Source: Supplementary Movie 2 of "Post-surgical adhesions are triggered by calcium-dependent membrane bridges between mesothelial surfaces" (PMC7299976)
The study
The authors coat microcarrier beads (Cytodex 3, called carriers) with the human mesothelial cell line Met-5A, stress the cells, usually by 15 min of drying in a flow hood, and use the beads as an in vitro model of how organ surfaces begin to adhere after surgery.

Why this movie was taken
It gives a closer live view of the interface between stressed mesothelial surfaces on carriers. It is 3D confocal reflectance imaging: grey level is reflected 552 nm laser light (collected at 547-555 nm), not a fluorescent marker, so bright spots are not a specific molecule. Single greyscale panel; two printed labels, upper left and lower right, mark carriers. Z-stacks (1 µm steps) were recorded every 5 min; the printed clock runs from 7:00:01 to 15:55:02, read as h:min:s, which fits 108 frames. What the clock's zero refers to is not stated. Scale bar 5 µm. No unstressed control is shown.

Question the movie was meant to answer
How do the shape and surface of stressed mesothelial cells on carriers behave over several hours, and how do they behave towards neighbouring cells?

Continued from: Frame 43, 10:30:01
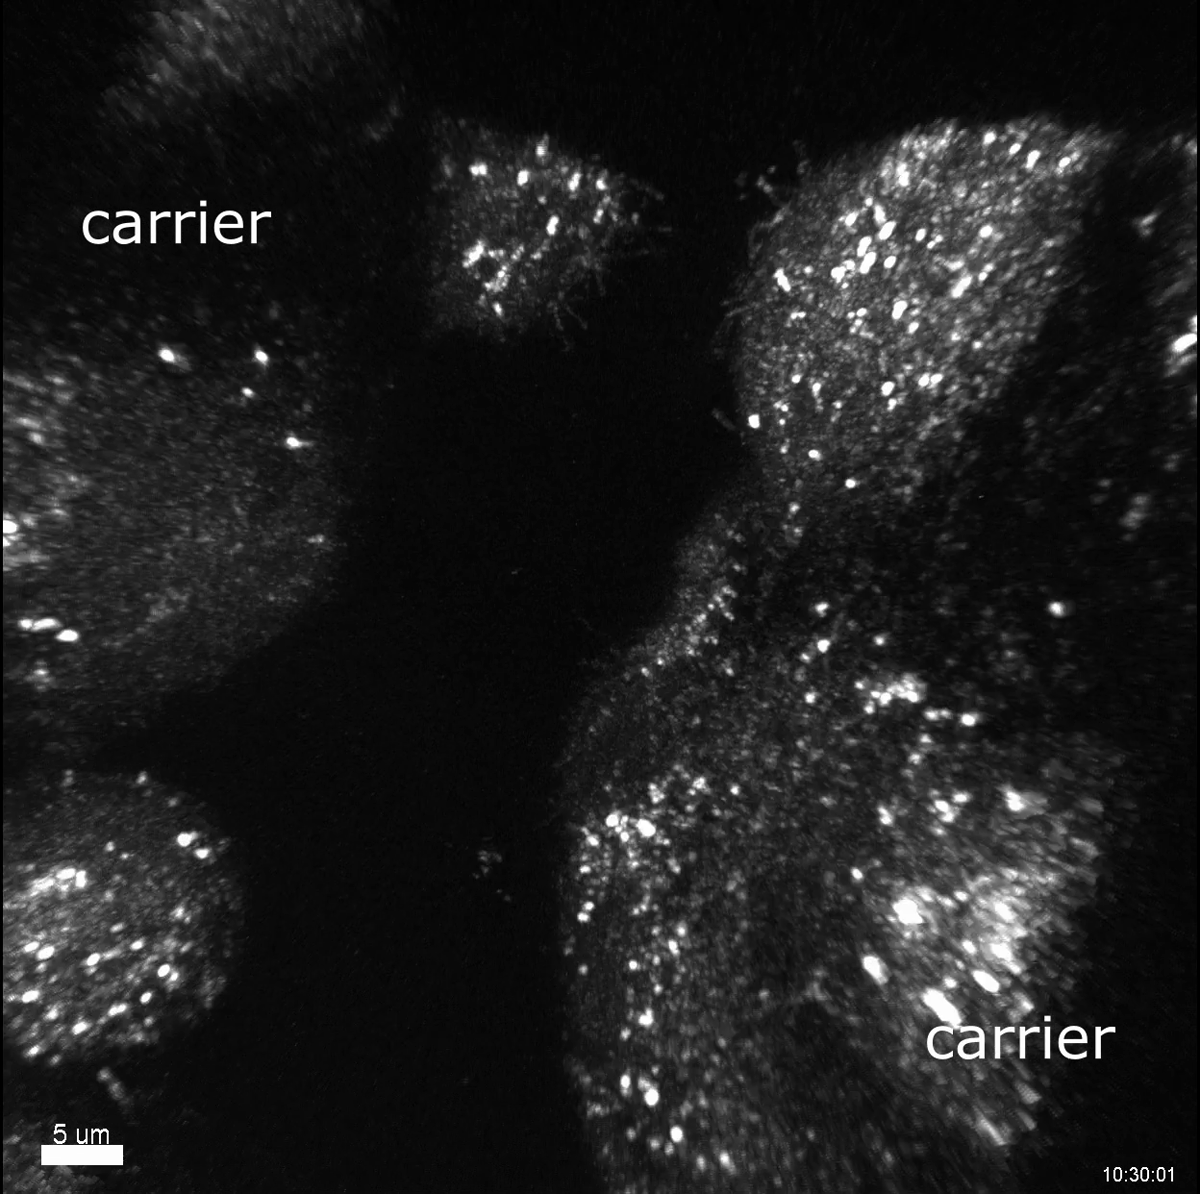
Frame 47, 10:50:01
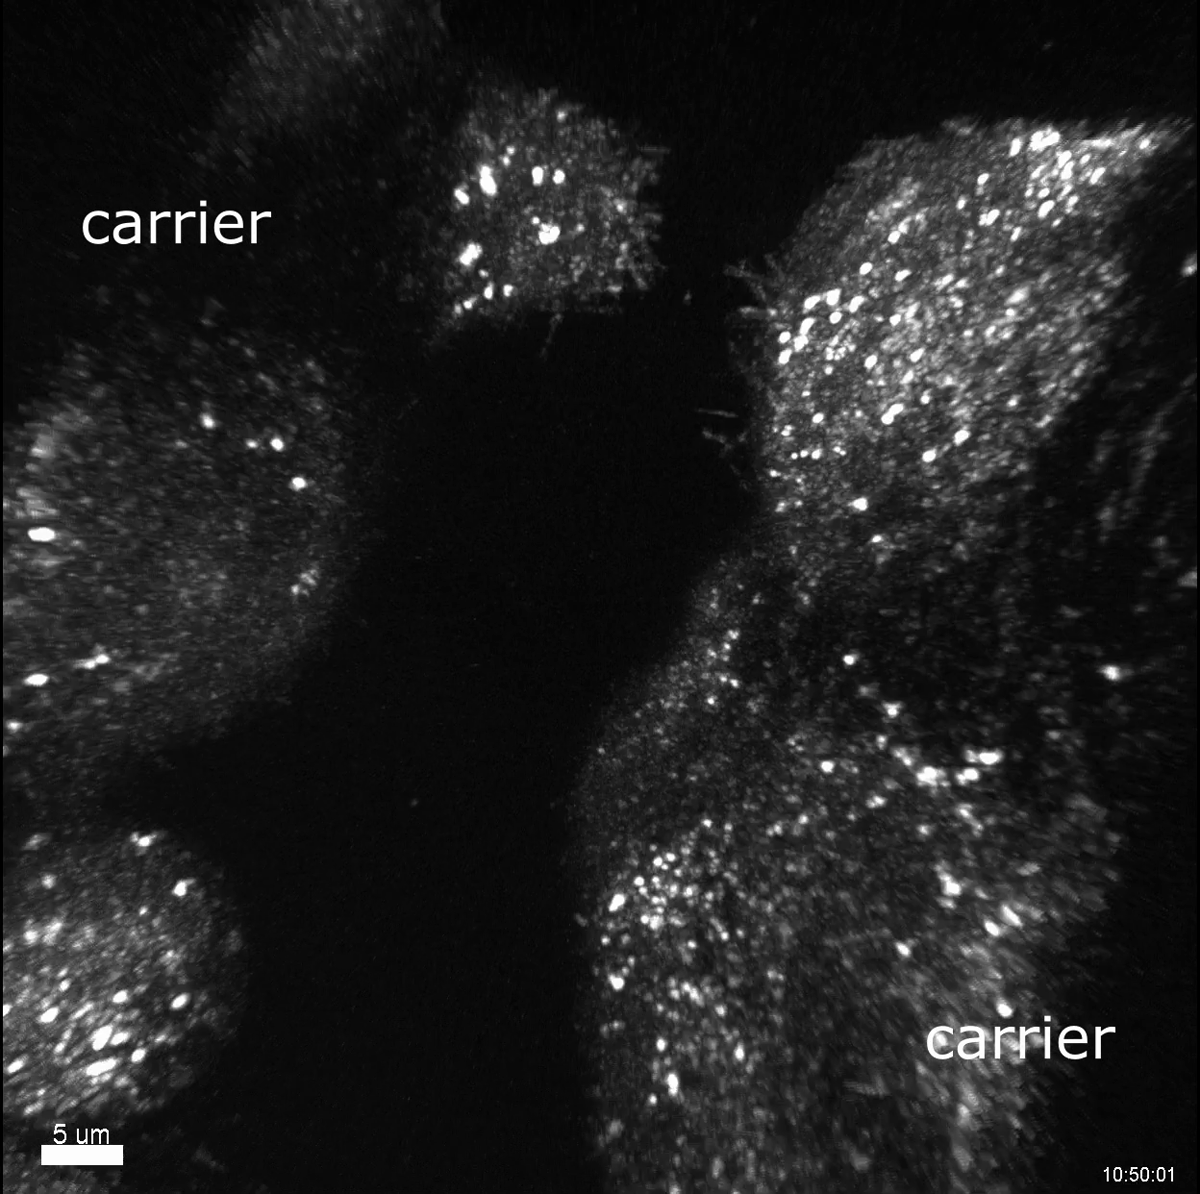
The facing mesothelial cells keep renewing their fine protrusions, and those on the shoulder cell now reach farther into the gap. Its spikes lengthen from about 1-3 µm to 3-4 µm by 10:50, with one group at the level of the wedge cell and a second, nearly parallel pair farther down its rim. Their slender shape favours actin-supported filopodia or long microvilli, though without an actin label this is a guess. The wedge cell has lost its pointed tip and now shows a broad, blunt front edged with short hairs. The bodies remain about 6-7 µm apart, with roughly 4 µm between visible tips, so contact has not been made.

The dome, upper left cell and rounded cell drift together by about 3-5 µm, but the wedge does not follow. Its new outline could reflect active reshaping or rotation. The dome's flank clusters stay bright until 10:45, then disperse and dim, consistent with organelle redistribution or tilting.

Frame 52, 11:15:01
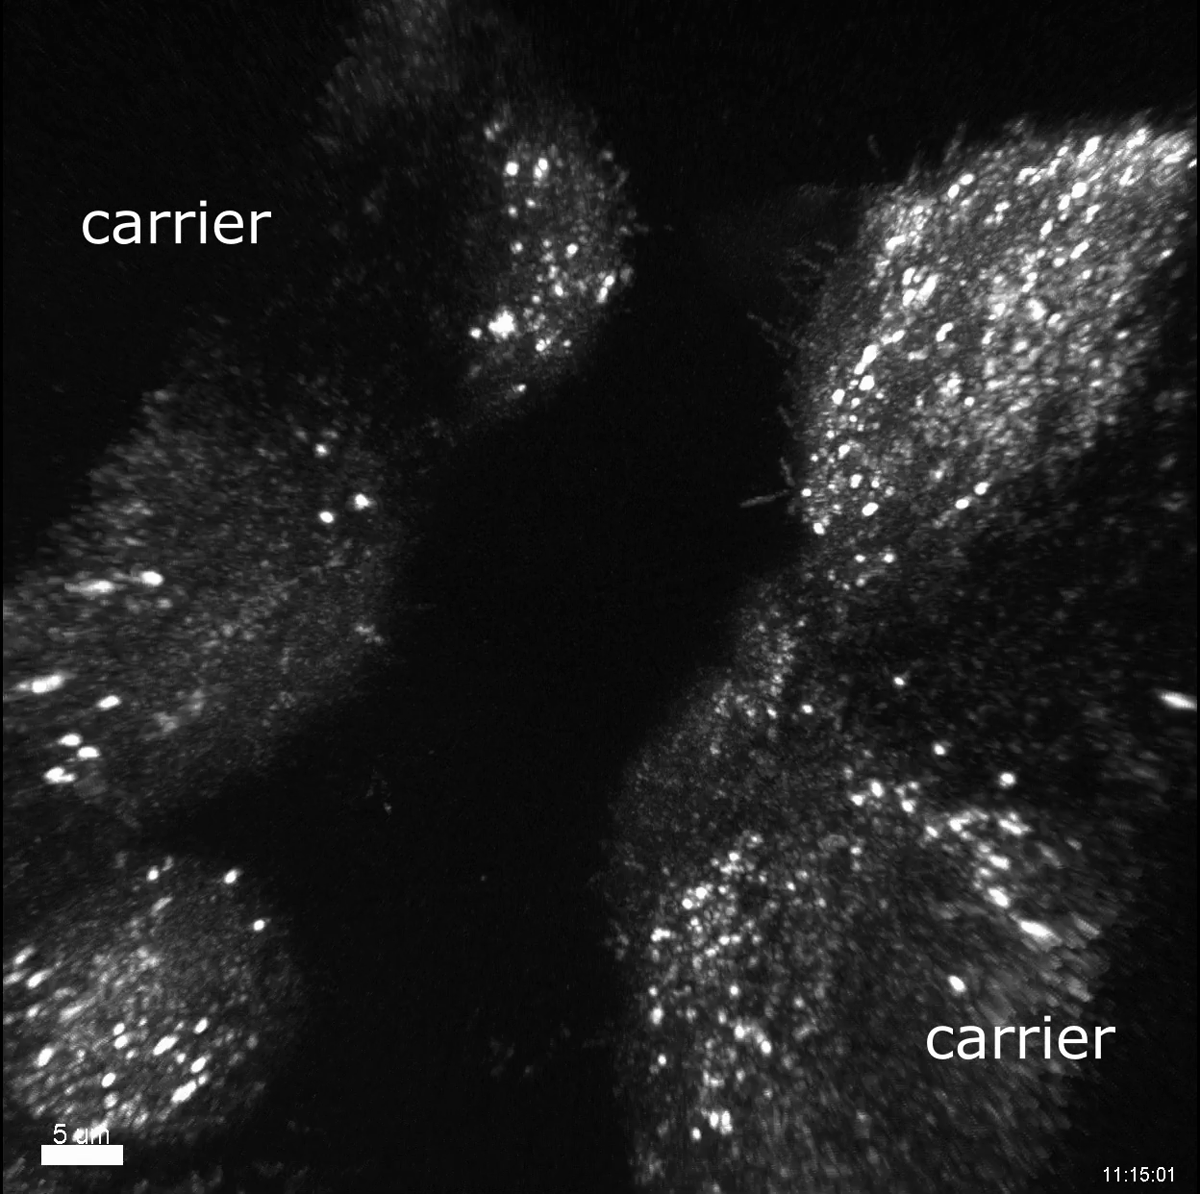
The shoulder cell keeps its fine protrusions, but they now look like a general feature of its surface rather than a reach toward one neighbour. By 11:15, hairs up to about 3 µm long sprout along most of its free rim, including the upper edge; a spike was already visible there at 11:05. Their positions change between stacks, probably through protrusion turnover plus rotation.

Meanwhile, the wedge cell withdraws about 3-4 µm by 11:00 and becomes smoothly rounded with few visible hairs, then recovers part of that distance as the cells drift together. Its gap from the shoulder widens from about 7 to 11 µm, so earlier approach did not lead to attachment. Active rounding or bead rotation could explain this.

From 10:55 a faint triangular haze persists beside the shoulder's upper corner. It is smooth, without the granules of the other cells, so it may be a thin lamella, a bleb or an out-of-focus surface; contact cannot be claimed. Granules crowded in that corner spread out by 11:15, consistent with organelle redistribution or tilting.

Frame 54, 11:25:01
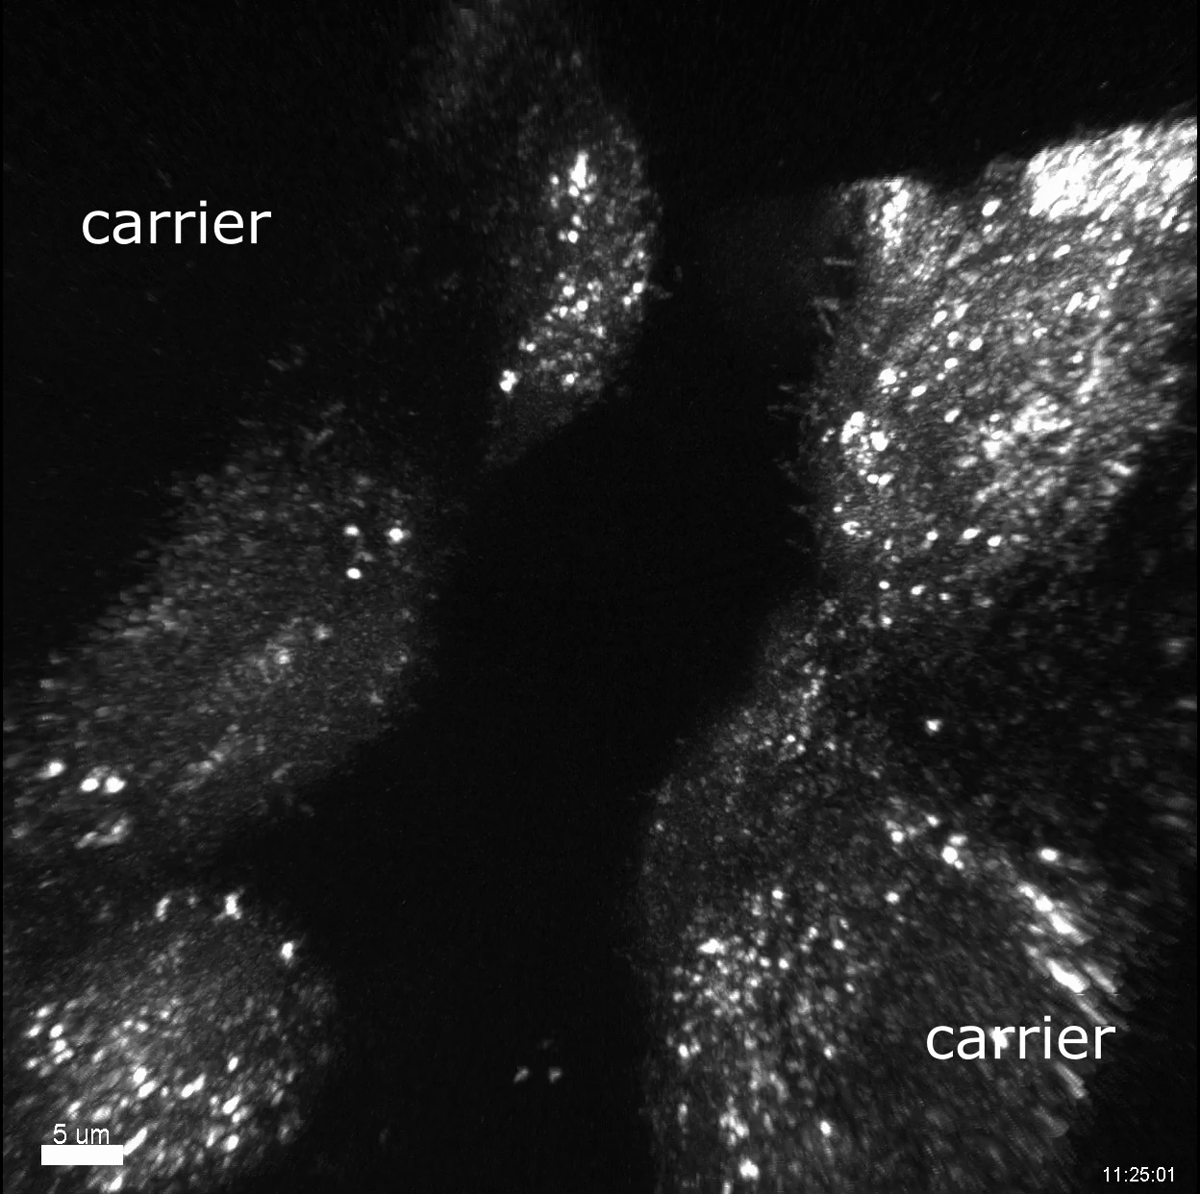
The shoulder cell is changing its surface and interior faster than the cells around it move, but still without meeting its neighbour. Its longest spike, about 3 µm, is gone or shortened by 11:20. By 11:25 the rim facing the gap carries mainly hairs of about 1-2 µm, and few remain on the upper edge. This fits rapid turnover of actin-supported protrusions, though tilting could hide some.

Inside the cell, granules lining the facing rim draw into a short row and then a compact cluster. The far upper edge brightens in two steps to a dense patch, and a small lobe with a notch beside it forms at the upper corner. Organelle crowding and local bulging could produce this; so could a surface turning toward the beam.

The other cells drift together by about 1.5-2.5 µm at their rims, with granules in the upper left cell moving nearly 4 µm, as bead rotation would predict. The wedge-shoulder gap stays near 10-11 µm. The haze persists within it, but no connection is resolved.

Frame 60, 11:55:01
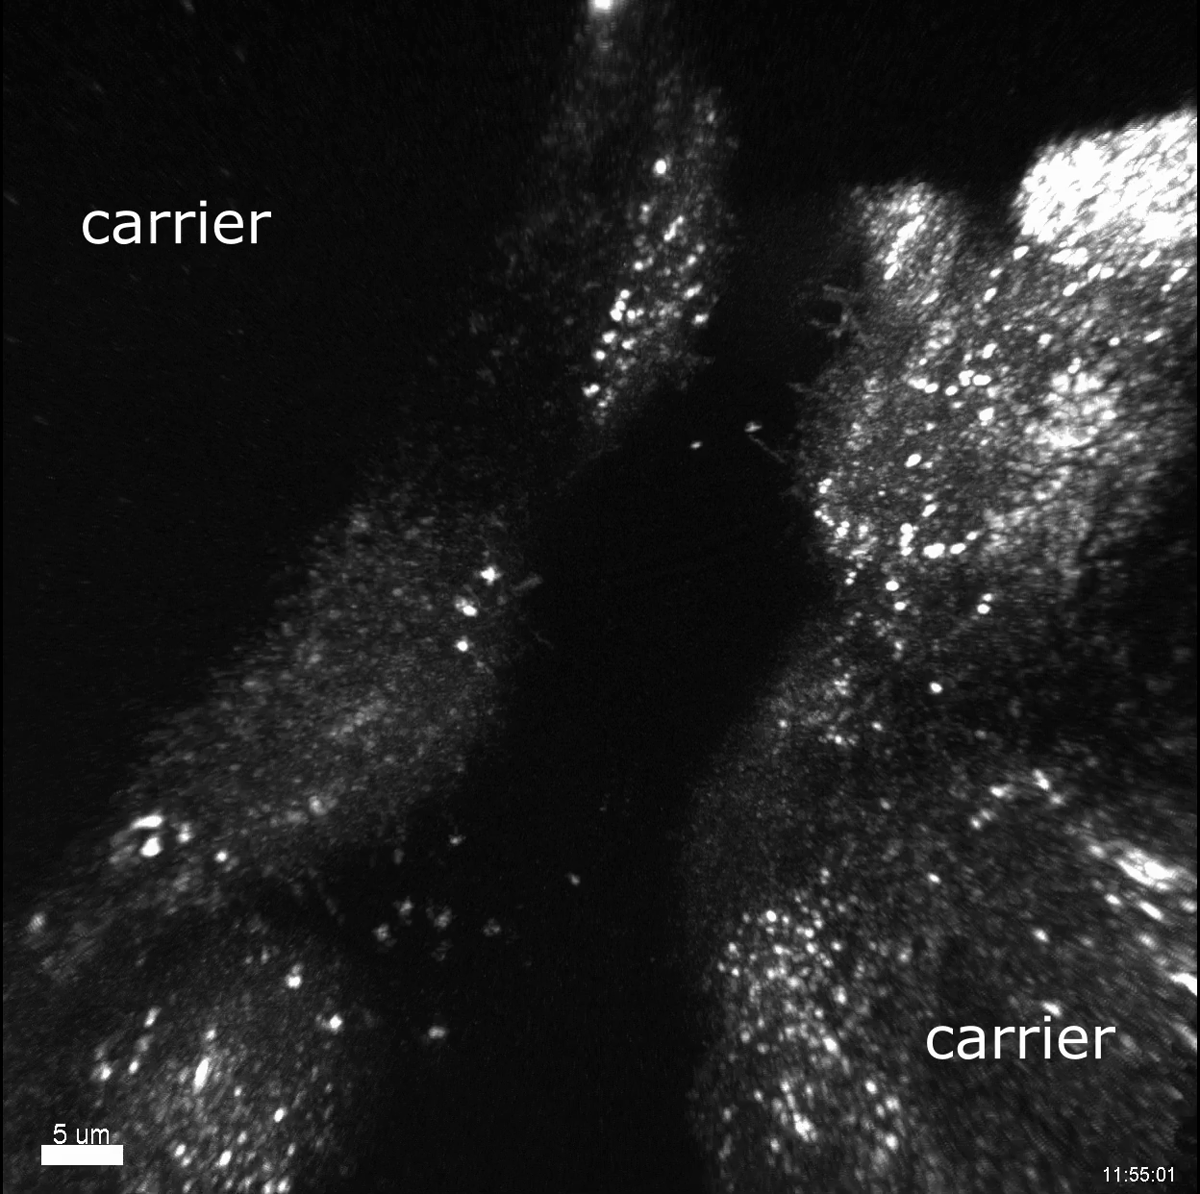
The mesothelial surfaces are being carried closer together, and the shoulder cell is again reaching into the gap without yet crossing it. The upper left cell and wedge cell advance steadily by about 4-6 µm, while the dome moves only 2-3 µm and the shoulder's facing rim barely shifts. The wedge-shoulder gap therefore narrows from about 11 to 7-8 µm. Movement of much of the upper left carrier's surface favours bead rolling over crawling by one cell.

Hairs on the shoulder come and go. By 11:55 its rim carries a looped, branched tuft and, lower down, a straight thread about 3 µm long with a bright tip. These are probably filopodia or membrane tethers. The upper left cell also shows a short rod at its rim.

Inside the shoulder, granules cluster near the lower facing rim at 11:40-11:45, then spread into an arc, suggesting organelle transport. The dense patch enlarges and the notch beside the lobe deepens; bulging or rotation could cause both. Several roughly 1 µm clumps near the rounded cell at 11:55 are probably debris.

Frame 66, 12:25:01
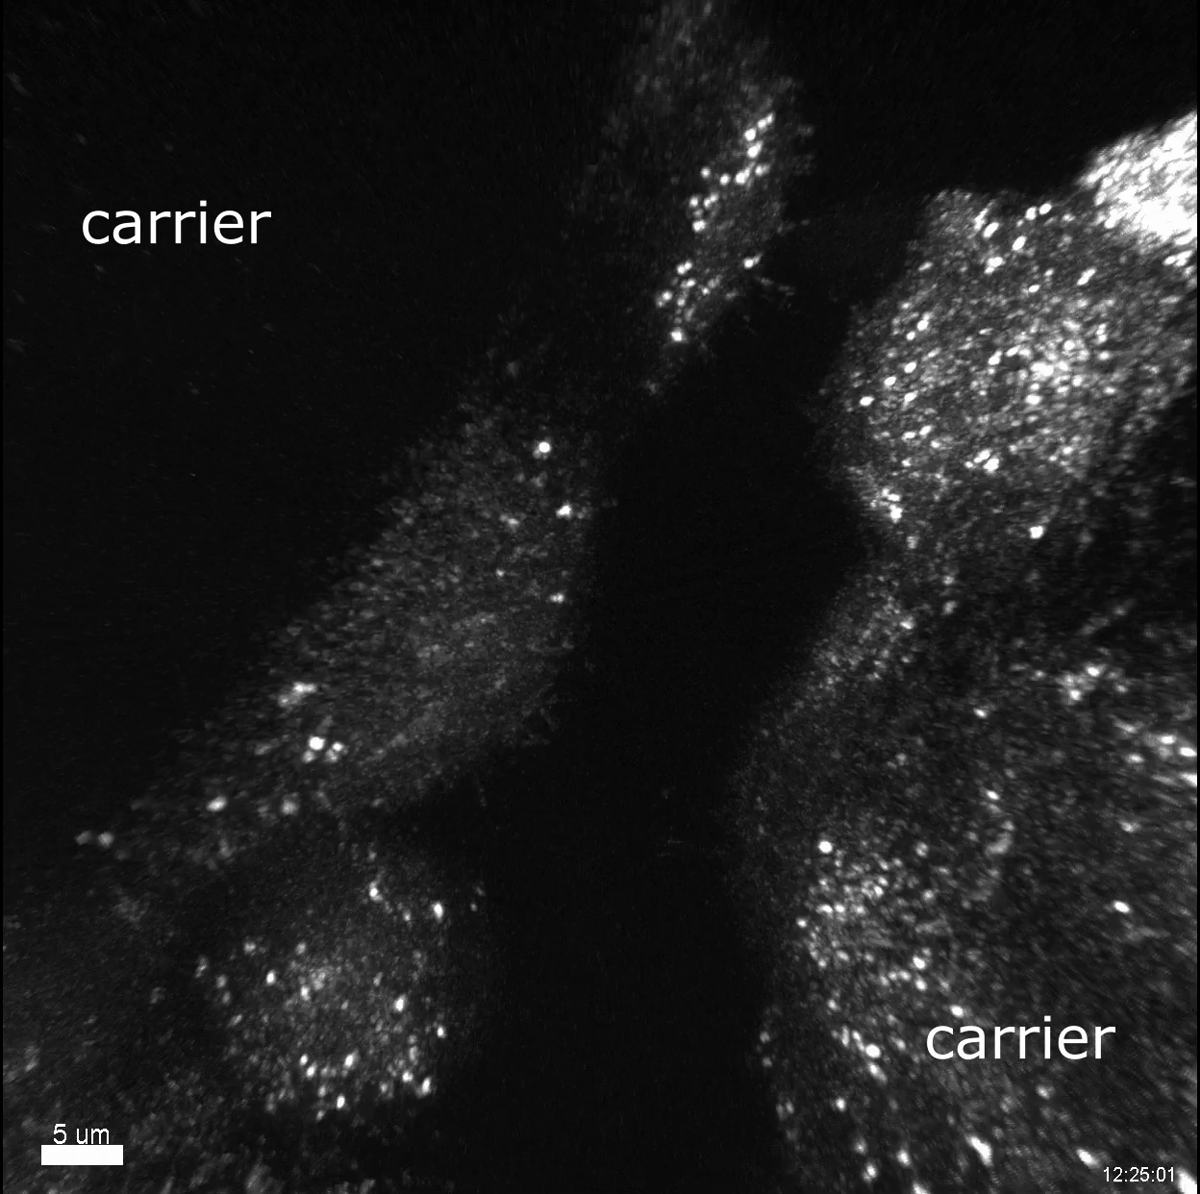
The mesothelial surfaces exchange short protrusions across the gap at their busiest yet, then the shoulder cell pulls back to a smoother rim without having attached. Around 12:05 the wedge cell bears several hairs about 3 µm long and the shoulder carries a tuft and spikes facing it, leaving roughly 3-4 µm between visible tips. The upper left cell's rim is also fringed, so protrusion is not confined to one pair. By 12:10-12:15 most of the shoulder's long hairs are gone, while the wedge shows fresh ones at 12:20-12:25. Rapid filopodial turnover fits, though tilting could hide some.

The shoulder's lobe shrinks until it is almost flush, its notch fills, and its granules spread through a rounder body, probably by retraction, rotation or both.

The rounded cell moves about 9 µm, mostly before 12:10, roughly with granules in the upper left cell, so it may ride on the same carrier. The wedge-shoulder gap narrows to about 6 µm, but stays open. The clumps near the rounded cell disappear by 12:00, as loose debris would.

